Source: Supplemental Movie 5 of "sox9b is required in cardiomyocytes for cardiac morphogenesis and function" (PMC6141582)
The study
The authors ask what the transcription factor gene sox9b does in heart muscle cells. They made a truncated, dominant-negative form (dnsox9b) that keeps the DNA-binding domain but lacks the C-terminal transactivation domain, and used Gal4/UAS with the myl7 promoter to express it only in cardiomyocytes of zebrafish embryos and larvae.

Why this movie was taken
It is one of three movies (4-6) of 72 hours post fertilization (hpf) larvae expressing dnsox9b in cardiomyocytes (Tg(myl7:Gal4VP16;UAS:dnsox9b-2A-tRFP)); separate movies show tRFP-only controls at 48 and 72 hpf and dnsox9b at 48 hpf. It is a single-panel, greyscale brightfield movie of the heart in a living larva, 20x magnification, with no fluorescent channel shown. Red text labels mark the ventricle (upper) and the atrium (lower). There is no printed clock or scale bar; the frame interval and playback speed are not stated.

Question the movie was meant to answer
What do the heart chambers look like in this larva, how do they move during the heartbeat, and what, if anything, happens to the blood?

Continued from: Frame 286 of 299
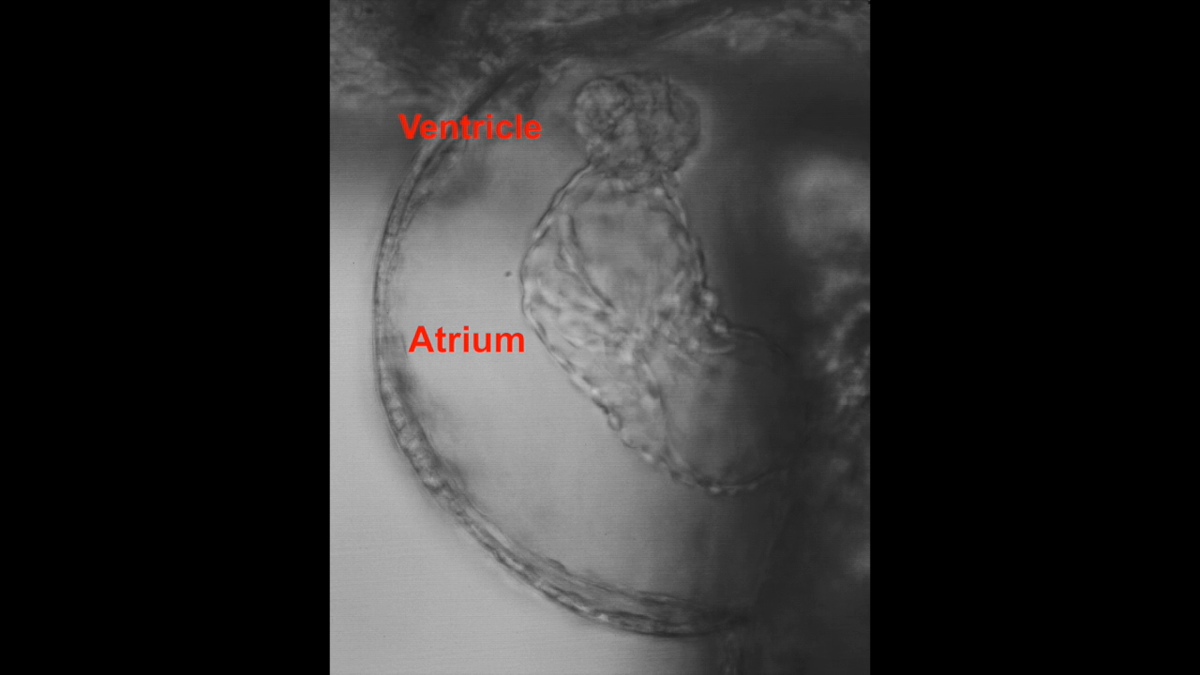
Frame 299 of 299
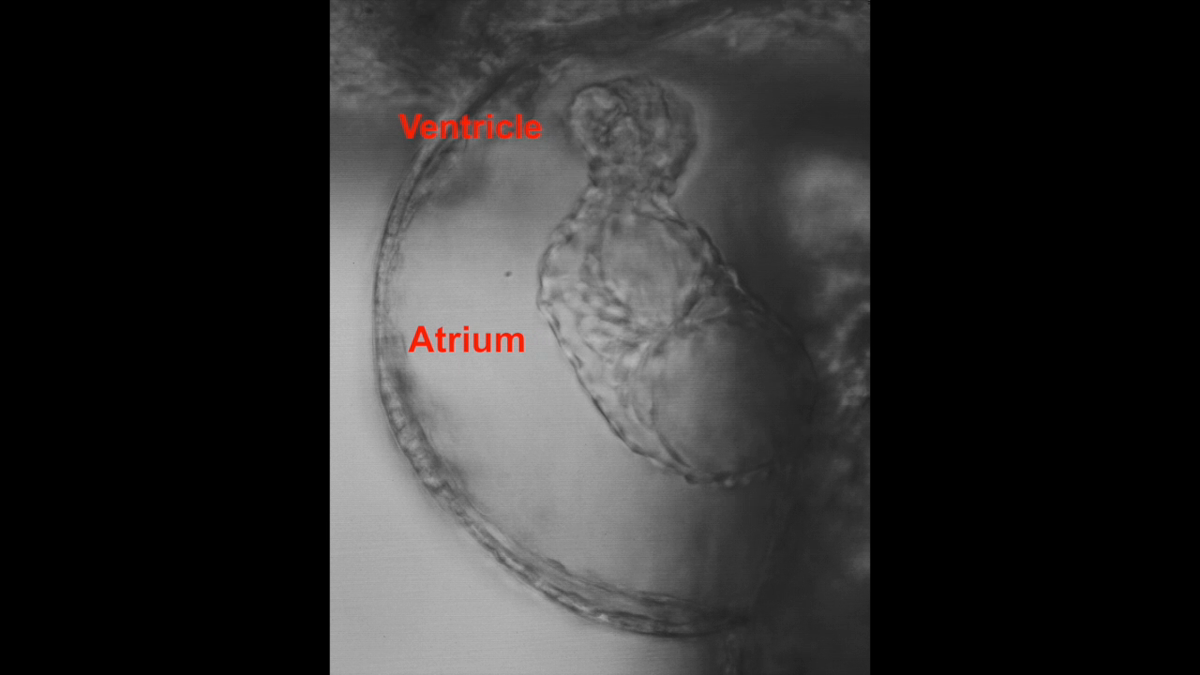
The atrium ends the recording midway through another beat: the squeeze of the half next to the ventricle is finished, and that half is already refilling. The mid-atrial notch moves toward the canal, its lining crumples until the lumen almost disappears, and the neck is drawn out. Within a few frames a rounded lumen reopens above the oblique fold, while the neck stays tight.

The inflow half hardly shrinks during this refilling; its outer wall eases inward, but its yolk-facing wall bulges out and its lumen stays full. Fluid may therefore return through the canal, or pass up from the inflow half while venous return replaces it.

The ventricle's atrial end is pulled into a stalk and its creases shift slowly, but its quick contraction has not yet come when the recording stops, just before it is due. A ventricular contraction therefore does not drive this early refilling. No blood cells cross either chamber. To the end, this heart combines a preserved atrial rhythm with a small ventricle that contracts weakly after the atrium, and no visible blood-cell circulation.

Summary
A zebrafish heart needs an orderly atrial contraction, a ventricle that fills and ejects, and a way to limit backflow. In this dnSox9b larva, atrial rhythm survives but pumping appears poor. The atrium beats every 24 frames throughout, about 13 times, with the inflow end contracting first (frame 19), then a notch at mid-atrium (frames 1, 25 and 215), then the half next to the ventricle, which is squeezed and refills (frames 7–13 and 299). The ventricle is small and compact but not still. Shortly after each atrial squeeze it gives one quick, shallow contraction: its atrial end is drawn in, shortening it by somewhat under a tenth, and its body rounds up (frames 14–16, 38–40 and 62–64). It misses one beat, near frame 87, while the atrium carries on; its interior then opens wider, and its next contractions are slower, recovering over about seven beats. The chambers lie almost end to end in a large pericardial oedema that does not change. Without a clock, heart rate is unknown; the 72 hpf control movie shows a beat about every 21 frames, but the two frame rates may differ.

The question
Largely answered. Chamber form is clear: a long, thin-walled atrium and a small, knob-like ventricle, poorly looped, within an oedematous pericardium (frames 1, 87, 215 and 299). Atrial movement is a regular contraction travelling toward the ventricle. The ventricle probably contracts weakly once per atrial beat, except for the one it misses, and changes shape more than it visibly empties; in the control its filling and emptying are obvious. No blood cells cross either chamber at any time, whereas both chambers of the control are full of moving cells. Clear plasma could still move, and the movie cannot show whether cells are scarce, pooled elsewhere or absent. The tRFP control supports linking the defects to dnSox9b, but two single larvae do not prove it.

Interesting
1. A strand-crossed gap separates the atrial lining from its outer wall throughout, and the lining is bunched and pinched at mid-atrium (frames 1, 19, 215 and 299). The gap could be retained cardiac jelly, and the bunches clumped endocardial cells, suggesting altered muscle-to-endocardium signalling or low flow. The gap and the pinch are fairly certain, their cause is not. Endocardial and myocardial reporters with hyaluronan labelling would test this.

2. The atrial contraction sweeps slowly, like peristalsis, and the half next to the ventricle starts to reopen before the inflow half contracts strongly and before the ventricle contracts (frames 9–13 and 299). Elastic recoil, transfer within the atrium or a leaky canal could explain this, but a ventricular stroke does not drive it. Optical mapping, tracer beads and imaging of the atrioventricular valve would separate the rest.

3. In the missed beat the ventricle is only displaced, without shortening, by an atrium that beats on time (frames 87–105). This makes passive pulling an unlikely explanation for the usual jerks. Conduction may have failed at the slow-conducting atrioventricular canal (PMC8558220), or the ventricular muscle may not have responded. The missed event is clear, its cause is not, and one event cannot show whether dnSox9b makes it common. Calcium imaging of both chambers over longer recordings would tell.

